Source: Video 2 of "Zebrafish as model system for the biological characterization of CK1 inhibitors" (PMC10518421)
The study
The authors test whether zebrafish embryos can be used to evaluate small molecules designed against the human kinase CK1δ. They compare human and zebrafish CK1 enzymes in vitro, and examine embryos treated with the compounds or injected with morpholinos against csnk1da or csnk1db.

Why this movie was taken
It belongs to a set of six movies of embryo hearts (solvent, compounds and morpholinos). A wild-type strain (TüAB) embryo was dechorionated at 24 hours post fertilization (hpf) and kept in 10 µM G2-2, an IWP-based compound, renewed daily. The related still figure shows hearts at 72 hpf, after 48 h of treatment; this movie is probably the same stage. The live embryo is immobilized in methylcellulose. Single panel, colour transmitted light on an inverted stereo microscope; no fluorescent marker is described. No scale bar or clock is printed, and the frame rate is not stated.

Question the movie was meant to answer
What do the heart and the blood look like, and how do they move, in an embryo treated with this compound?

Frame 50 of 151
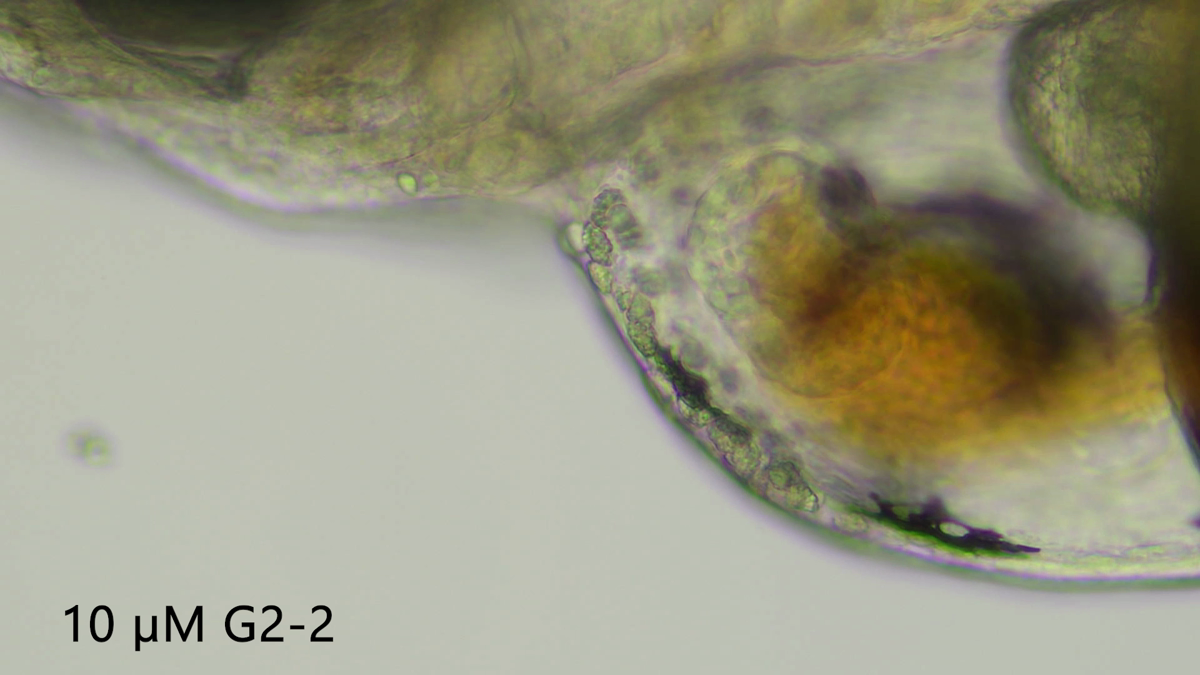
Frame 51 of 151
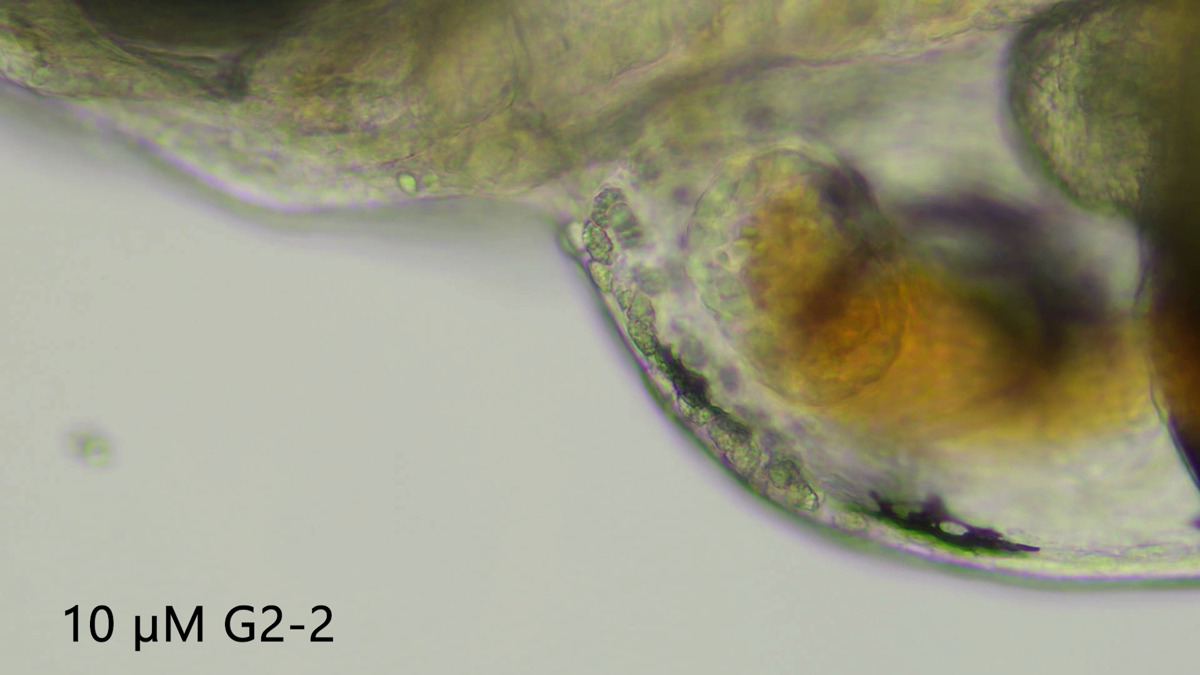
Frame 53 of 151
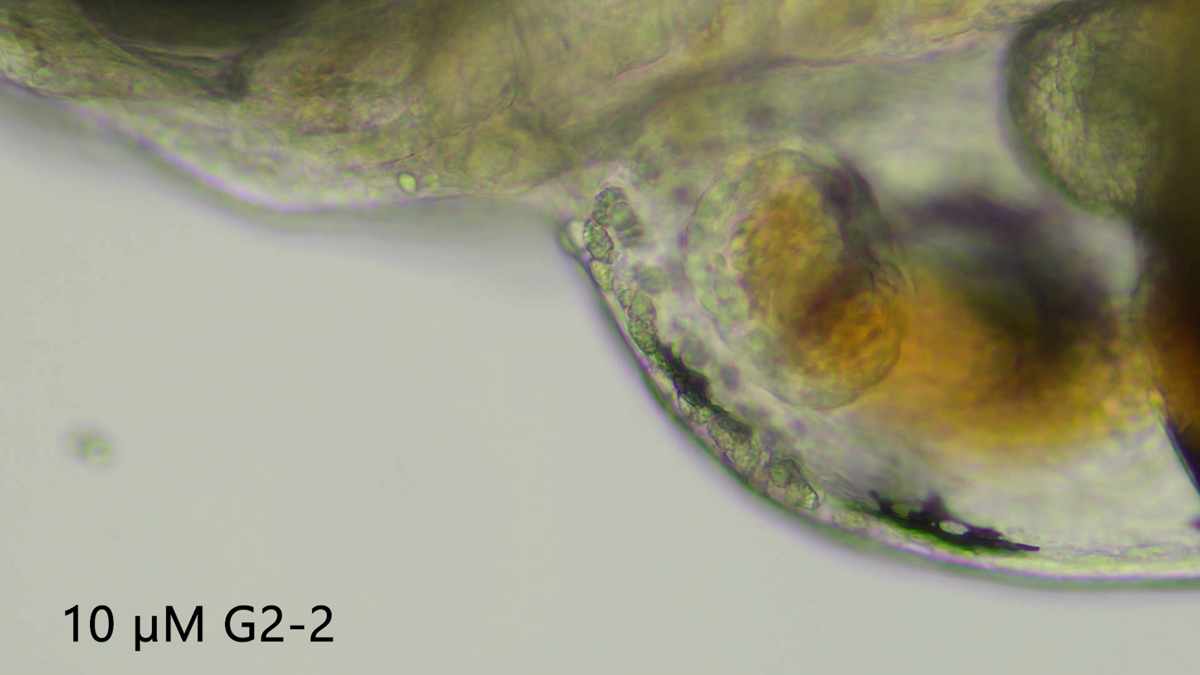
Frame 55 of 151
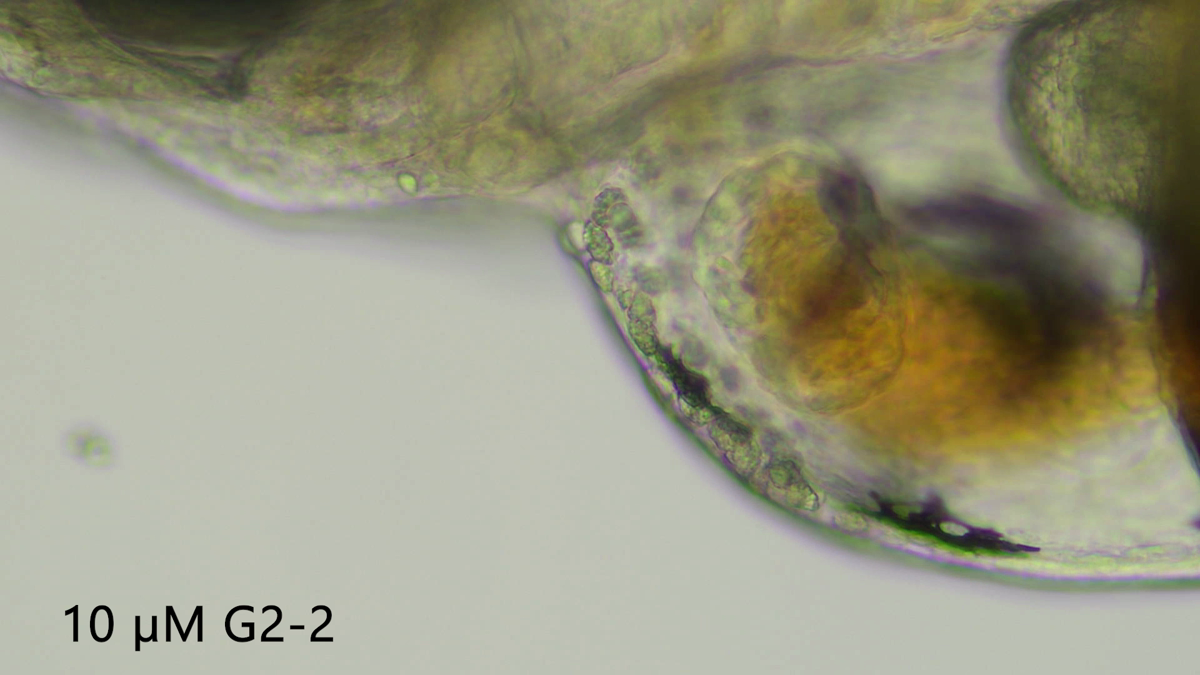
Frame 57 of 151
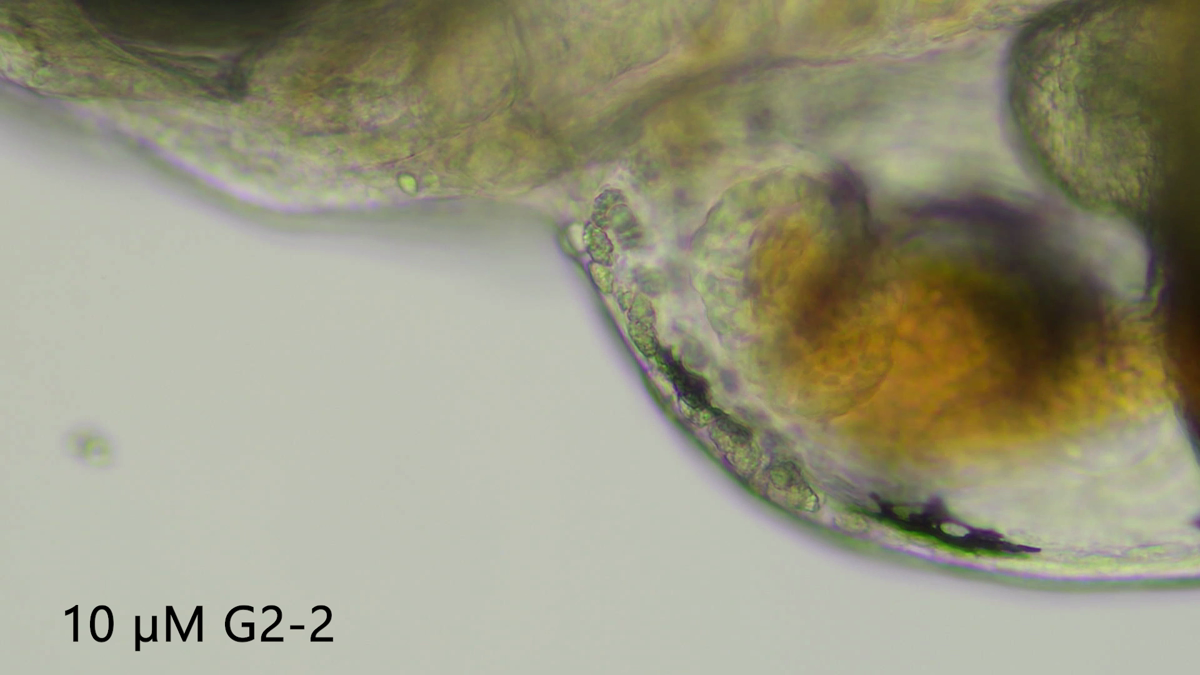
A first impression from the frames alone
Rare but regular beats: about 66 frames per cycle, 1:1 atrium to ventricle, with no small beats in the pause. Seen: the atrium fires at about 50 and 116, and the ventricle follows about five frames later each time. Ventricular refills begin near the movie start, near 70 and near 135, so three refills fit one period although only two beats are filmed. The pauses show no partial atrial twitch. Notes report about 11 frames per beat in the solvent movie, about 46 with G2-3 and about 10 in both morphants. Inference: slow pacemaker firing or block of exit into the atrium, rather than dropped ventricular beats. It goes with the compounds and not the single knockdowns, so an off-target channel effect, inhibition of both paralogues or general toxicity are all open.

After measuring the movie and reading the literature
Drug-treated fish hearts beat rarely but in order
In one zebrafish embryo given the kinase inhibitor G2-2 the heart beats about six times less often than in the solvent control, and each of the two filmed beats runs from atrium to ventricle with a somewhat longer delay, whereas the one filmed embryo for each of the two target-gene knockdowns beats at the control rate.

What was not tested comes first: no electrical recording, double knockdown, washout or replicate embryo is available, so cause and mechanism are inference from one embryo per condition.

The first reader's observation holds. In the G2-2 embryo the atrium contracts at frames 50.9 and 116.7, and the ventricle follows in 2 of 2 beats. Three refills give two intervals, 66.6 and 65.7, the first tied to a beat before filming. In 2 of 2 pauses the largest atrial transient is below 1% of a beat; an added 5% twitch would have been seen, a 2% one might not.

The slowing is not a camera effect: atrial emptying takes 1.6-1.7 frames against 2.2 in solvent. The solvent heart beats every 10.9 frames, so the treated heart runs at one sixth of that rate. G2-3 beats every 46-47 frames, with one earlier interval near 51, so it is not strictly regular. Control, csnk1da and csnk1db morphants beat every 10.4, 9.7 and 10.5 frames.

One measurement goes against a simply slow, otherwise normal heart. With the same method for both, the atrium-to-ventricle lag is about 6.0 frames against 4.6 in solvent, and ventricular emptying takes about twice as long. Conduction is kept beat by beat, but it or the ventricle is impaired. Congestion, toxicity and channel effects could each do this.

Rare atrial activation is therefore the main cause of the slow rate, most simply slow pacemaker firing; exit block from the pacemaker would look the same. Dropped ventricular beats, usual with strong hERG block, are not seen. The ventricle refills without an atrial beat, so refills are no sign of hidden beats.

The paper names bradycardia and argues that similar morphant defects make an off-target effect unlikely. In its own movies slowing is present in 2 of 2 compound movies and in 0 of 2 single-morphant movies. This weakens that inference for heart rate without overturning it: G2-2 inhibits both paralogues and CK1epsilon, I found no check of knockdown in the passages read, and higher doses kill.

The nearest known case is the DLST mutant, with slow initiation and preserved conduction. This is a more severe, drug-induced case of a known kind. Its modest value is the mismatch between drug and knockdown, which heart rates in many embryos and a double knockdown could settle.

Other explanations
1. Different frame rate: <3%. Atrial emptying is no longer in frames than in DMSO.
2. Dropped ventricular beats (2:1 block): <5%. The atrium is silent between beats.
3. Exit block at the inflow: about 15%. It looks identical in contraction; needs calcium or voltage imaging.
4. hERG-type block as a contributor: about 20%. For: bradycardia is common with such blockers, and refill is late. Against: no 2:1 block, which is usual at higher doses; late refill also follows from the absent atrial kick.
5. Sodium-channel or other conduction block: open, about 10-15%. For: A-V lag 30% longer, slow ventricular emptying, and IC261, another CK1 inhibitor, blocks sodium channels. Against: atrial emptying is fast; nothing was found for G2-2.
6. General toxicity or energy failure: about 30%. For: 40 µM G2-2 and 20 µM G2-3 kill, and the ventricle empties slowly. A DLST mutant slows only to 57% of sibling rate against about 17% here.
7. Hindbrain control, as the authors propose: <5%, from general knowledge of weak autonomic control at this stage; not tested.
These overlap as contributors and do not sum to one.

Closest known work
Nearest: PMC4335124 (opened at passages): DLST mutant zebrafish, 81 vs 143 bpm at 72 hpf, excitation starts in the atrium and each wave is followed by chamber contraction; same class of rhythm, genetic cause, milder. New here: the compound class, the six-fold size, and the contrast with the single morphants.
PMC10518421 (source, opened): bradycardia named, rhythm not described in what I read.
PMC7844309 (opened at passages): hERG blockers, bradycardia plus 2:1 block; the block is absent here.
PMC10126419 (opened at passages): screen in which several compounds give bradycardia with regular conduction; different compounds.
PMC3549995 (opened at passages): PF-670462 abolishes larval locomotor rhythm; no cardiac effect in the passages returned; later stage.
PMC6941124 (opened at passages): IWP derivatives in cells; notes sodium-channel block by IC261.
PMC7785991 (title and opening only): MCU mutant with sinus-arrest-like rhythm.

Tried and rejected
Frame-rate or splicing artefact: rejected. Hidden twitches: rejected down to 5%. Three refills as extra ventricular activity: rejected, the first fits an unfilmed beat. FFT period of 75.5: discarded, bins too coarse. Apparent alternation in the csnk1db movie: rejected, 13 beat intervals are 10.4-10.6. My own earlier claim of a near-normal A-V delay: withdrawn; it is about 30% longer by onset and about 60% by half-emptying. Ten searches found no zebrafish CK1-inhibitor heart study other than the source; abstracts and openly licensed papers only.

